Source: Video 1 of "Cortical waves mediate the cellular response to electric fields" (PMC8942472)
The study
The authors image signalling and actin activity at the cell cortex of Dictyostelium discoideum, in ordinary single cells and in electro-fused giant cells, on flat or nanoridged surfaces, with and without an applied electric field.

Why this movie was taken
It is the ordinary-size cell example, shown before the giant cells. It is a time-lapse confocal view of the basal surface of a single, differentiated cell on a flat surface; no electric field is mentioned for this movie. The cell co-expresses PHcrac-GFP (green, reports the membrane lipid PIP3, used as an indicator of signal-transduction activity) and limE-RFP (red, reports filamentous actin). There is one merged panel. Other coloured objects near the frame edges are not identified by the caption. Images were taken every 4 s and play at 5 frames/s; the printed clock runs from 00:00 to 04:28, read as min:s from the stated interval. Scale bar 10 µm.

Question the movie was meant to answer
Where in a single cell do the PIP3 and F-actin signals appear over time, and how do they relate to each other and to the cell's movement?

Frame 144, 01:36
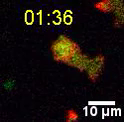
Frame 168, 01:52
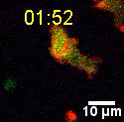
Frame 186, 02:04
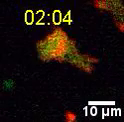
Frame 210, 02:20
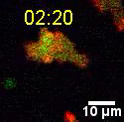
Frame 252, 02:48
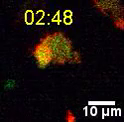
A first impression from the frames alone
Protrusions repeatedly start limE-poor and acquire F-actin only as they slow. Seen: four successive protrusions emerge with weak PHcrac and limE no stronger than at resting margins. Each gains several µm over successive 4 s steps; in at least the forward lobe and the right-angle pseudopod, limE enters the tip as extension stalls. The brightest limE stays several µm behind the moving edge. Established: pseudopods are normally pushed by branched actin at the edge, while blebs start actin-poor and are then re-corticated. Inference: the steady pace of about 0.4–0.5 µm/s does not look like one bleb. The candidates are a thin actin layer above the basal focal plane, chained small blebs, or pressure-assisted extension next to an actin-rich patch. The recurrence in one cell makes this more than a single odd bulge.

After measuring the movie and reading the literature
Cell tips outrun the bright actin patch
In one crawling amoeba, four protrusions pushed forward at about 0.4 µm per second with only about the resting level of the actin marker at their tips, and in three of them the bright actin patch could be followed falling several micrometres behind.

What cannot be settled comes first. This is one cell in one movie, imaged in one plane every 4 s, without a membrane or actin-nucleator marker. What pushes the tips is therefore untested.

The first reader saw four protrusions whose tips seemed poor in F-actin until they slowed. The core is real but narrower. All four tips advance steadily, mostly at 0.34-0.53 µm/s over about 5-9 µm, and edge limE falls as they go. In three of four the bright limE patch can be followed dropping further behind, most clearly from 1.9 to 9.8 µm in the right-angle pseudopod; the side projection cannot be scored. Edges moving at similar speed in the same cell were brighter before and after this period (118 before, 99 during, 108-153 after), although the steps are not independent.

Several measurements go against the original wording. All four protrusions leave a limE-rich edge, so they do not start limE-poor. PHcrac at the moving tips is not weaker than at resting margins. The thin green rim is mostly a recording effect: the green-red edge offset changes with speed by about -0.65 s throughout the movie, as if green is recorded after red. After correction, tip limE is at or slightly below resting level in four of four, and averaged over the tip no deficit remains 3-5 µm deep. At stall, corrected limE rises in two of three events and falls in the last bulge. The speed-limE correlation is negative in all four and significant in none.

The best reading, at about 0.55, is an ordinary pseudopod whose basal actin patch lags behind. Published pseudopods extend at constant rate in this speed range, nearly all stopping within 30 s. The pushing actin may be thin or above the plane. Against this, other protrusions of this cell, and single cells in Video 10, have limE-rich edges. Pressure-assisted extension stays possible at about 0.25; published blebs expand abruptly, unlike these.

The paper does not report the gap. It says the wave stays at the leading edge; the 48 s panel of Fig 1a shows a dim lobe ahead of the bright arc without comment. The nearest published result I opened is a LimE ring set away from the membrane in some fan-shaped cells. What remains is the same kind of lag in four successive protrusions of one amoeboid cell, with no clean repeat in three other movies.

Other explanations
1. Pressure-assisted extension or chained small blebs, about 0.25. For: tip limE at or just below cortical level during extension; rise at stall in 2 of 3. Against: E4 does not rise; extension is steady over 12-20 s whereas published blebs expand abruptly, typically within one frame at 2 frames/s (PMC7007555); no detached cortical arc was identified. 4 s sampling cannot exclude chained blebs.
2. Acquisition effect as the whole explanation (channel delay, edge blur), about 0.15. For: it accounts for the green rim, and the lag-corrected tip is only 0-15 below rest. Against: on-axis patch lag of 8-12 µm in 3 of 4 events, and the early/middle difference.
3. One classic bleb per event, about 0.03: contradicted by speed and duration.
4. Bleaching, saturation or focus loss, about 0.02: the patch stays bright (up to 235) and tip PHcrac is not reduced.

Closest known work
Nearest, opened by keyword: PMC8666840. Same: a travelling LimE ring set back from the advancing edge, in 'type 2' fan-shaped Dictyostelium. Differs: stable fan-shaped cells; here transient pseudopods of one amoeboid cell. What is left as new: only that a similar lag occurs in four successive protrusions of one cell.
PMC7007555 (opened): pseudopods always have F-actin at the leading edge and extend steadily; bleb membrane is initially free of F-actin and expands abruptly. These events do not match either fully.
PMC7725310 (opened): constant-rate pseudopods with sudden stop; same kinetics, attributed to branched F-actin at the tip.
PMC13064307 (opened): cites F-actin returning to a bleb once expansion ceases; its own case is F-actin-rich protrusions of coronin-null cells.
PMC5800805 (opened): Arp2/3 not enriched where blebs occur.
Search hits only, not opened: PMC6799977, PMC7850500.

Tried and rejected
The apparent actin-free outermost rim: traced mainly to a velocity-dependent channel offset. LimE filling of newly gained area: not distinctive. First mask leaked into the clock, replaced. Automated gained-area events in Videos 2 and 10: dominated by hole closures and a jump cut, not used. A deep tip-wide limE deficit: not supported after lag correction. Growing patch lag in E1: not measurable on its line.

